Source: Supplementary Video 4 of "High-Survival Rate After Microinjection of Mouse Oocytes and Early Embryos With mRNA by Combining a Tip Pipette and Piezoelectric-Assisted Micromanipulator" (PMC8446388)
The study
The authors inject liquid samples such as mRNA into the cytoplasm of mouse oocytes and early embryos at several stages, using a fine-tipped glass pipette together with a piezoelectric-assisted micromanipulator, and assess how the cells tolerate it.

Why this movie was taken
It is one of a set showing the operation on each sample type; this one shows cumulus–oocyte complexes (COCs: oocytes still surrounded by cumulus cells) from hormone-primed 8-week-old ICR mice, collected 44–48 h after PMSG. Single-panel transmitted-light view on an inverted microscope, in an M2 medium drop under mineral oil. Two glass tools are used: a wide holding pipette (cut diameter about 30–70 µm) and a fine-tipped microinjection needle. In the study the injected sample was mRNA encoding GFP; no fluorescence is shown here. No genetic treatment is described. Scale bar 73.5 µm. Frame interval and playback speed are not stated, and no clock is visible in the two frames checked.

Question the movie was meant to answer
How is a COC handled and injected with this set-up, and how do the oocyte and its surrounding cells respond?

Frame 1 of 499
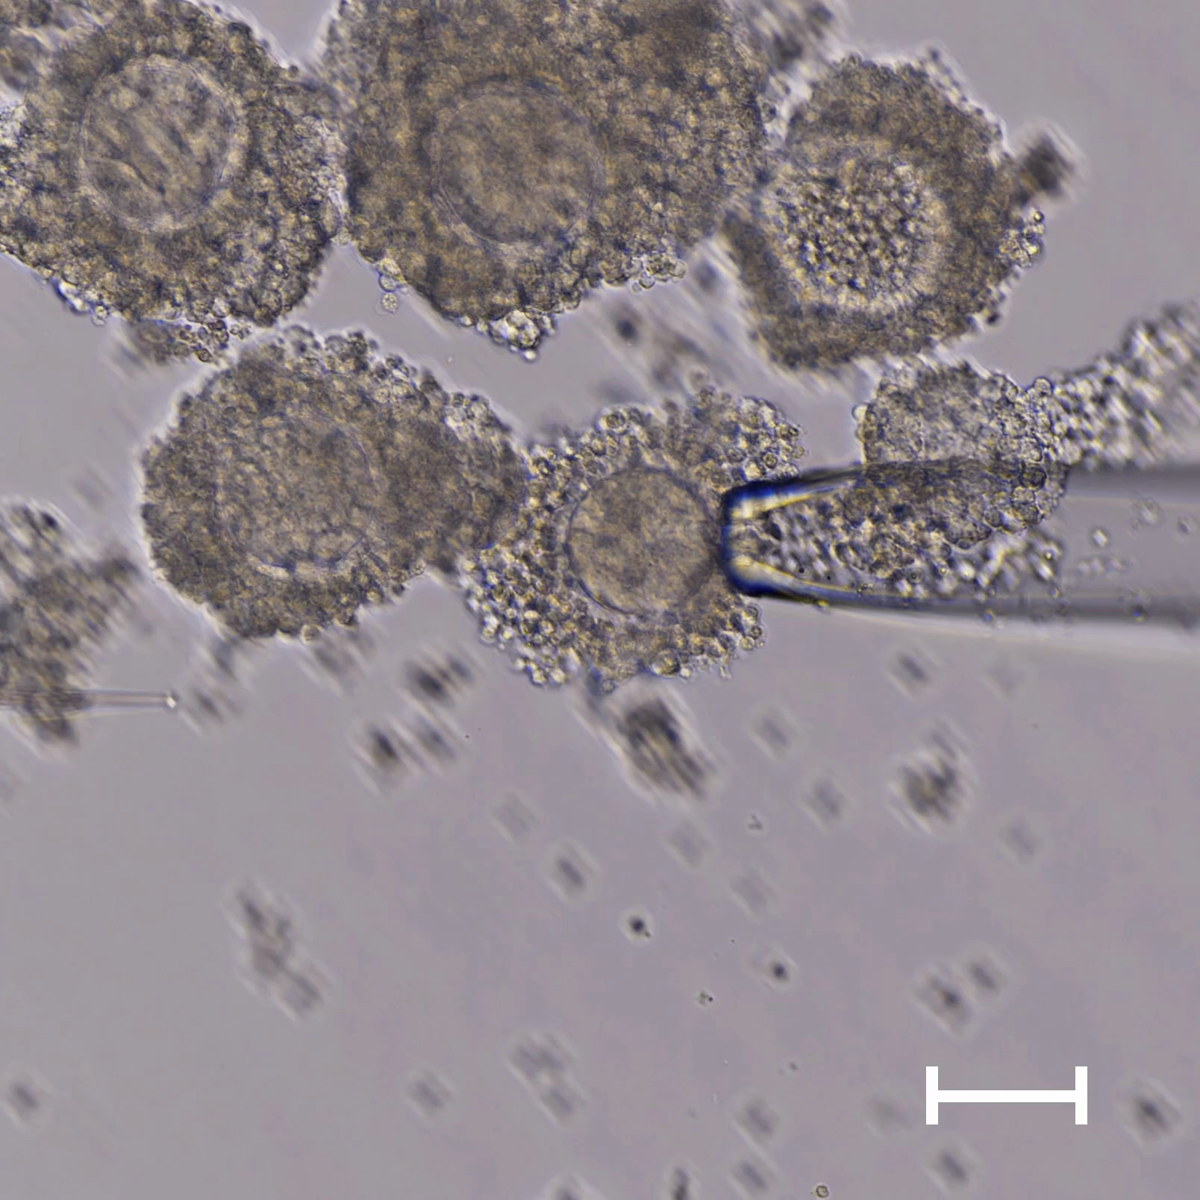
Each cumulus–oocyte complex is a single large oocyte, enclosed by its zona pellucida and a multilayered coat of small somatic cumulus cells. Other work shows that cumulus cells send fine projections through the zona to gap junctions on the oocyte, supplying metabolites and cGMP that helps hold meiosis at prophase. An ovulatory LH/hCG signal normally breaks this arrest and makes the cumulus secrete a hyaluronan matrix and expand. These mice received PMSG, with no ovulatory trigger described, and most complexes still have dense, tightly packed coats, consistent with an unexpanded state. The oocytes are probably immature, though I cannot resolve a germinal vesicle to confirm it.

The experiment asks whether a needle can pass through cumulus, zona and oocyte membrane to deliver liquid without destroying the cell or its partners.

Injection has not begun: the fine needle is still well away from the target. Suction from the holding pipette probably secures the central complex, whose oocyte lies beside the pipette mouth, round and intact at roughly 70 µm across. Its coat is thinner and looser than its neighbours', exposing the oocyte's outline. Cumulus cells already fill the pipette's mouth, suggesting that suction strips this soft layer more readily than it deforms the zona-enclosed oocyte.

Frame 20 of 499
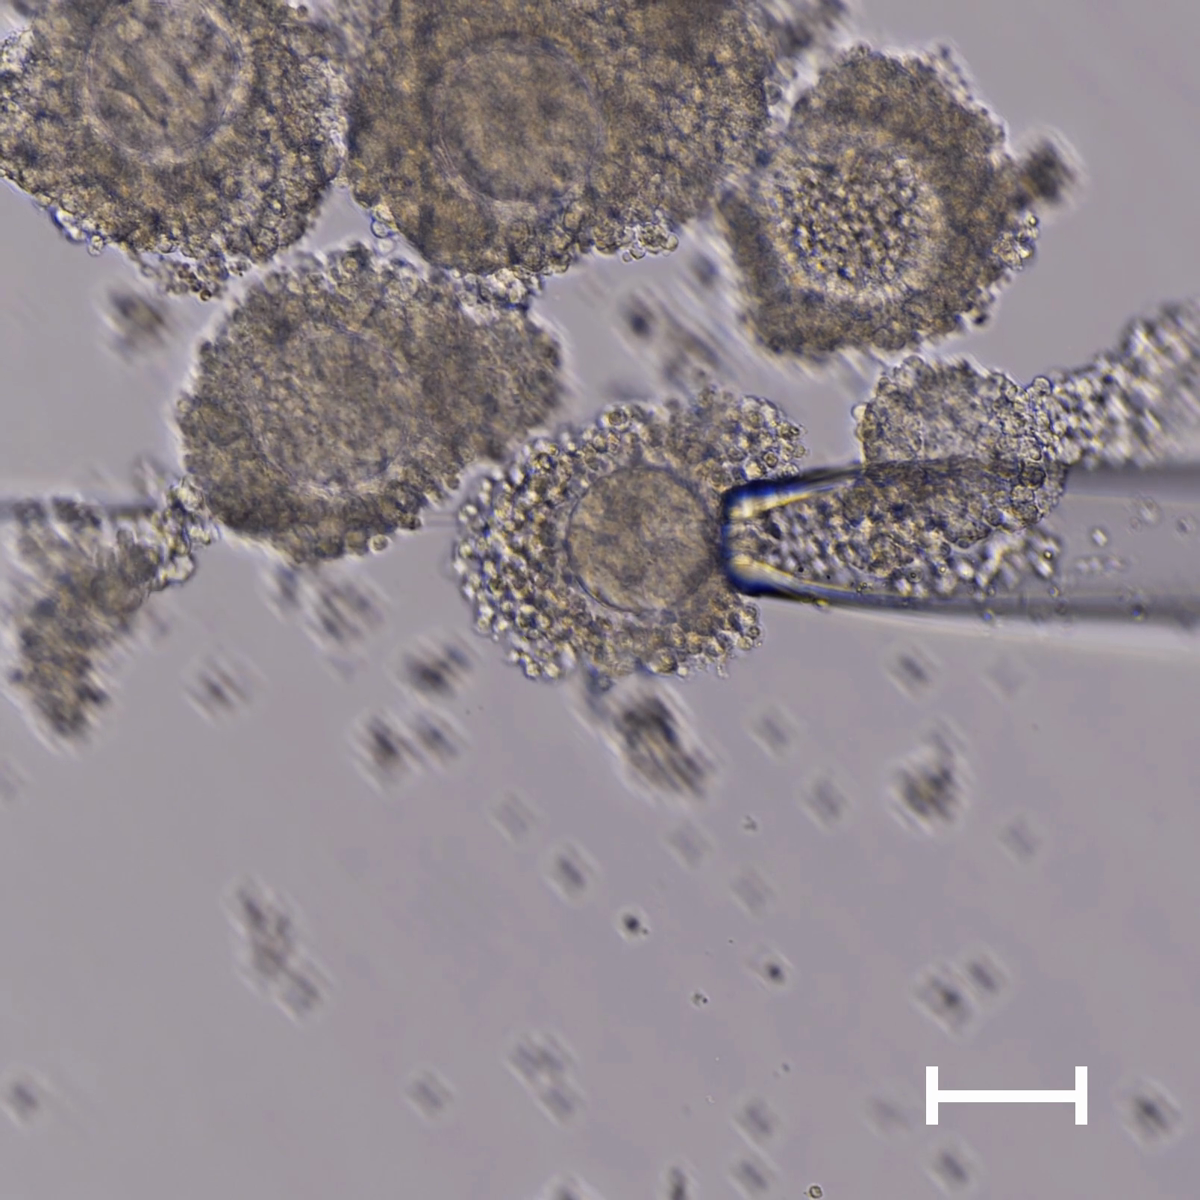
The neighbouring complex behaves as one cohesive tissue: pushed, most likely by the needle assembly sweeping past, it separates from the held complex and moves off in one quick displacement, then stays nearly still. Its coat keeps its outline and sheds no obvious cells, so cumulus cells hold to one another, through cadherin-based and gap junctions in other work, more strongly than the two complexes held to each other. The complexes above it also shift, probably nudged along.

The held complex stays in place through this, which supports the earlier inference that suction secures it. Its oocyte remains round, and the coat on the side facing the needle is now uncovered and intact.

A strand of loose cumulus cells stretches from the detached clump to the displaced complex where the needle shaft crosses, suggesting that these cells cling to glass or to each other. The needle is now out of focus and roughly level with the held oocyte; no penetration is visible.

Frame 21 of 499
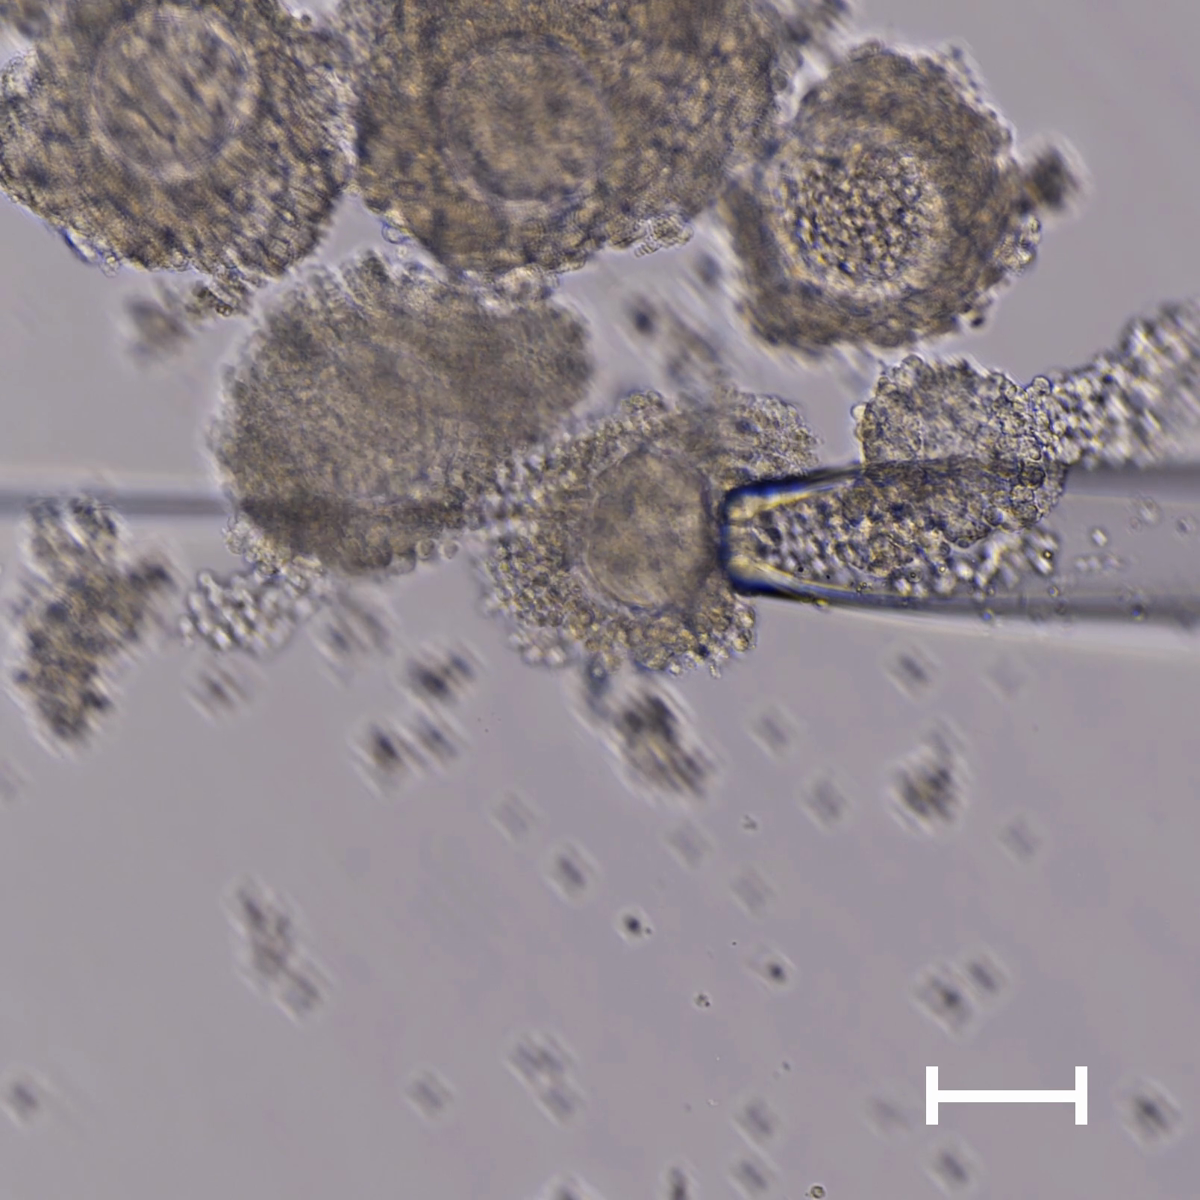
The needle's advance now loads the held complex, and its oocyte gives way: in one step it narrows along the needle axis from about 67 to 57 µm and lengthens across it, as a soft cell in an elastic zona should when squeezed against the pipette mouth. Motion blur limits the precision, but the change is too large to be blur alone.

Two routes could carry the force. The displaced neighbour moves back toward the held complex by about 20 µm as one cohesive mass and presses on its coat. The shaft's dark shadow crosses the neighbour's lower part, at the level of the upper half of the held oocyte, so the needle has probably also run past or through this coat edge and is pushing on the held complex directly, dragging the neighbour along.

The loose cumulus strand no longer bridges to the detached clump. A patch of these cells now lies beneath the displaced complex, so their attachment to the clump was probably weaker than the contacts within the compact coat.

The tip is hidden among cumulus cells, and there is no clear evidence that it has crossed the zona or oocyte membrane.

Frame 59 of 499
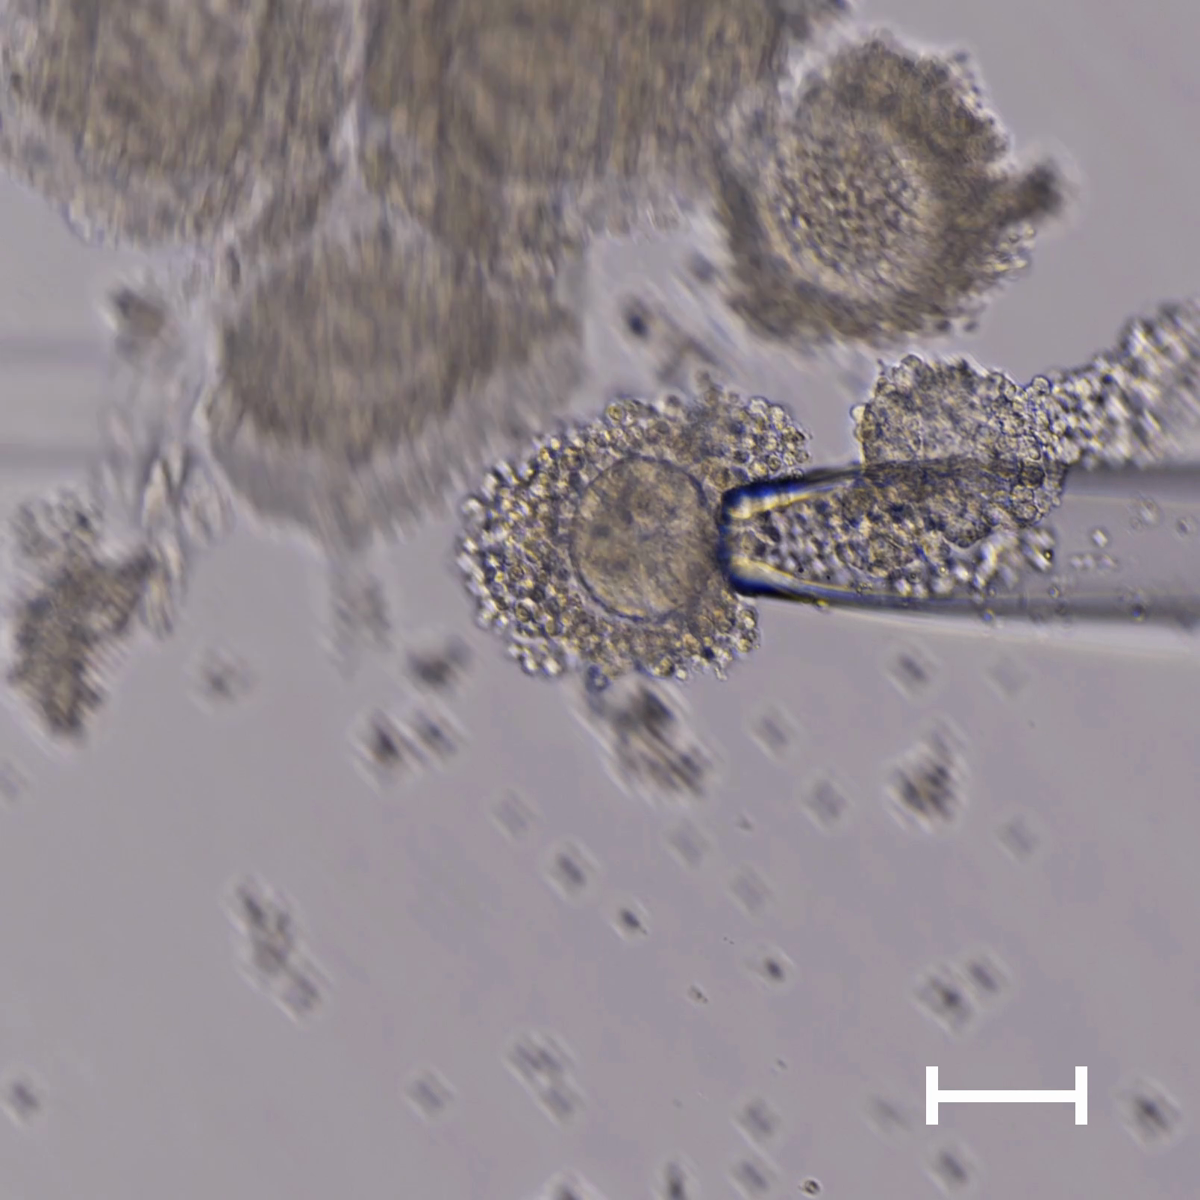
This is probably the first injection, and the oocyte resists, yields and recovers. It narrows further to about 52 µm, its needle-facing side flattens, and a notch forms exactly level with the shaft. The neighbour's broad push would not make so local a dent, so the needle has probably passed this coat and now loads zona and cortex directly.

The dent then fills and the oocyte widens steadily to about 66 µm, beginning while the neighbour and shaft are still in place. That fits piezo-assisted puncture relieving the load, as in denuded oocytes injected in the same study, which round up as the visible tip breaks through; slow relaxation of the zona and actin-rich cortex could contribute. The tip is hidden here, so breakage and delivery remain unproven. The boundary stays continuous, with no visible cytoplasmic leak.

The neighbour is then moved quickly away as the shaft shifts to the same side, with loose cumulus cells streaking alongside. The held complex's needle-facing coat spreads back outward as a continuous layer, showing that its contacts survived.

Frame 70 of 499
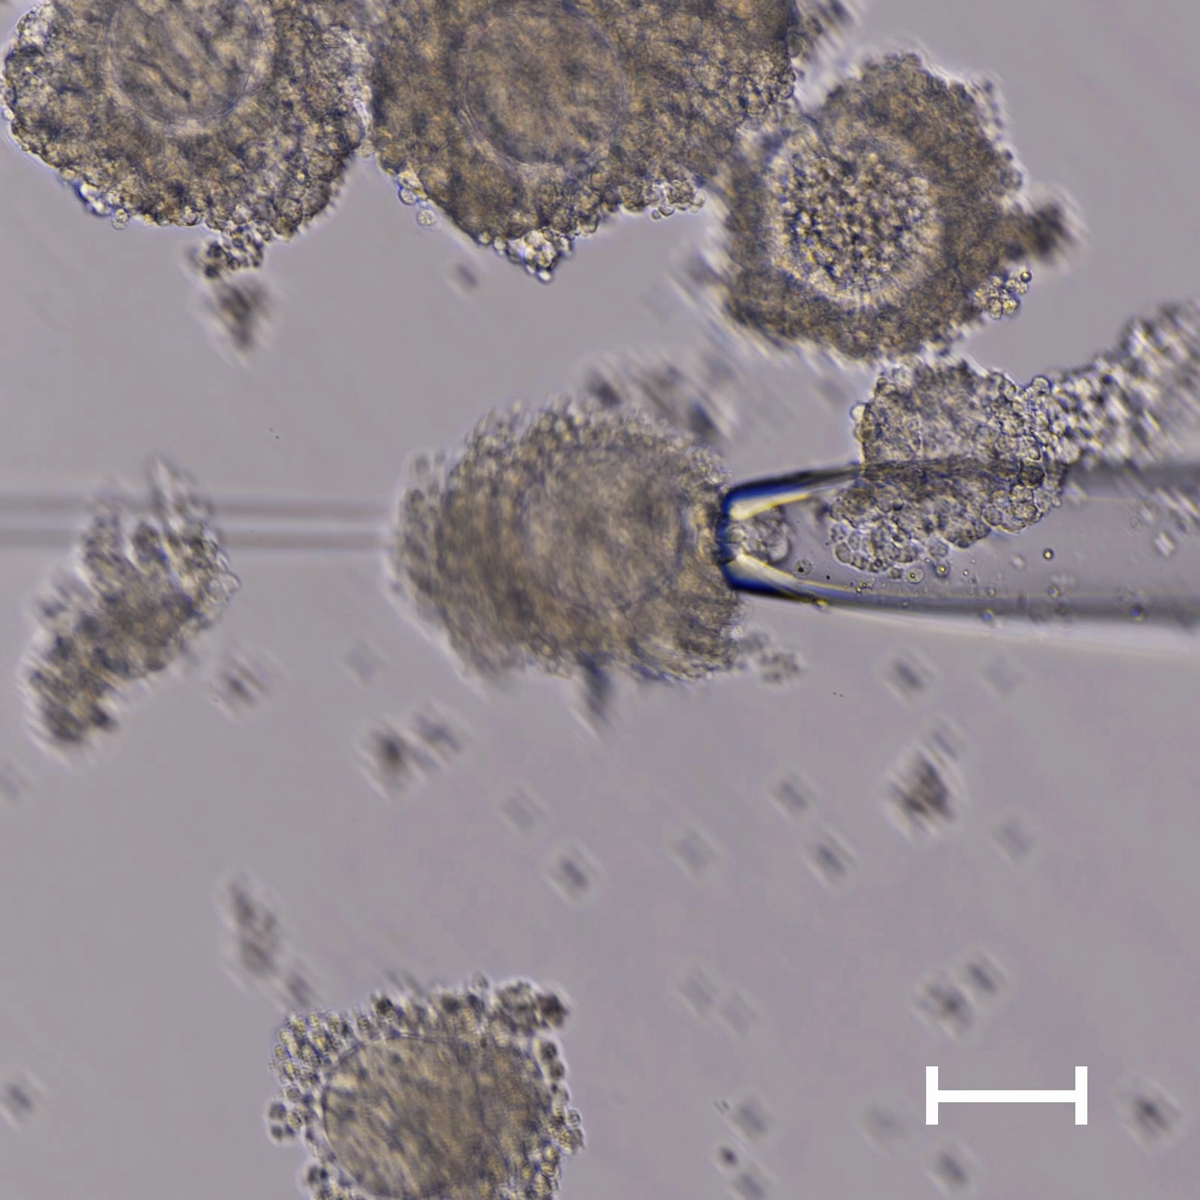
The complex held until now is cleared from the pipette after what was probably its injection, making room for the next one. It leaves the mouth and is swept away quickly as the needle shaft comes down across it. Its oocyte stays enclosed in a cumulus coat, while a few loose cells trail behind. Suction had probably been eased, since the coat slips free without visible tearing and most of the cells that filled the pipette mouth are gone or have moved deeper inside.

The neighbouring complex then moves rapidly across and docks at the same pipette, probably helped by the needle and renewed suction. Its thicker, more continuous coat survives the transfer, again pointing to strong contacts among the cumulus cells. Its oocyte lies off-centre, close to the mouth, with a round, intact outline.

After a short rest, the whole complex shifts about 20 µm into line with the needle, so oocyte and coat move as a unit. The shaft now meets the outer coat; whether its tip has entered the cumulus is unclear, and nothing shows it crossing the zona.

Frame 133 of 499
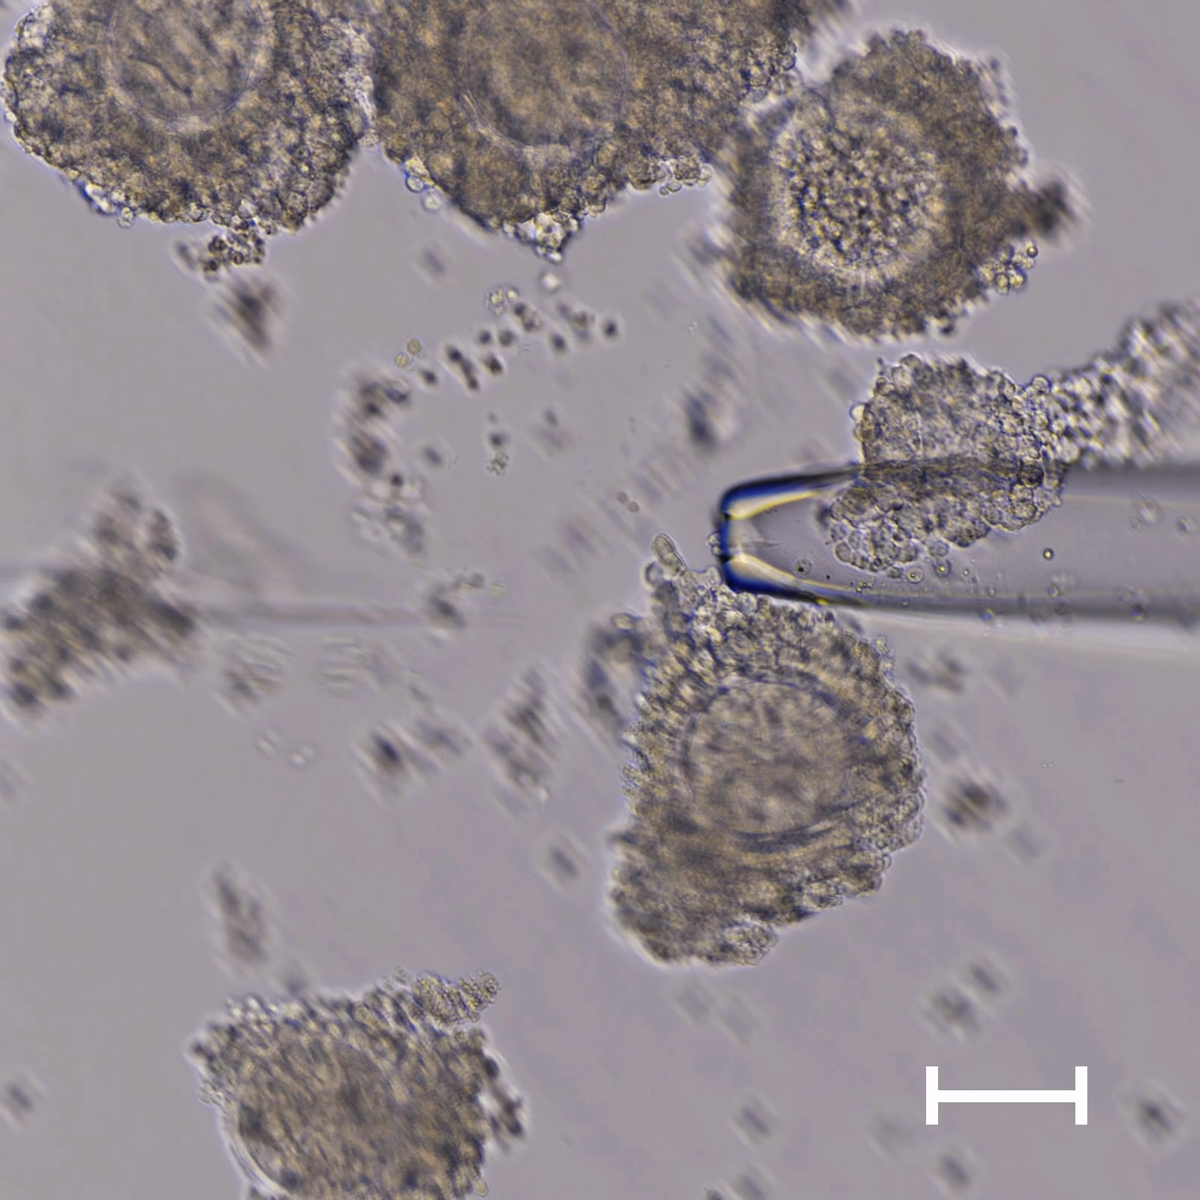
This is probably the second injection. The needle presses through the cumulus coat, and the oocyte narrows along the needle axis, its needle-facing side flattened and slightly indented, as the zona and elastic cortex resist. The loose cells riding on the shaft come about 25 µm closer in this phase. The oocyte then starts to round up while those cells still creep forward by a few micrometres, and continues as the shaft withdraws. Rounding that begins before withdrawal fits piezo-assisted puncture relieving the load, since a simple push should deepen the dent. However, the tip is hidden by the coat, so neither membrane breakage nor liquid delivery is directly visible.

The shaft then drags the coat sideways, but the complex swings back to the mouth, so suction or caught cumulus still tethers it; only a second sweep frees it. The oocyte is round again, with a continuous outline and no visible leak or collapse, consistent with a small wound that reseals; longer-term survival cannot be judged. The coat still surrounds it, though stretched into a lobe on one side. The cumulus cells scattered nearby probably came mainly from the loose clump on the shaft.

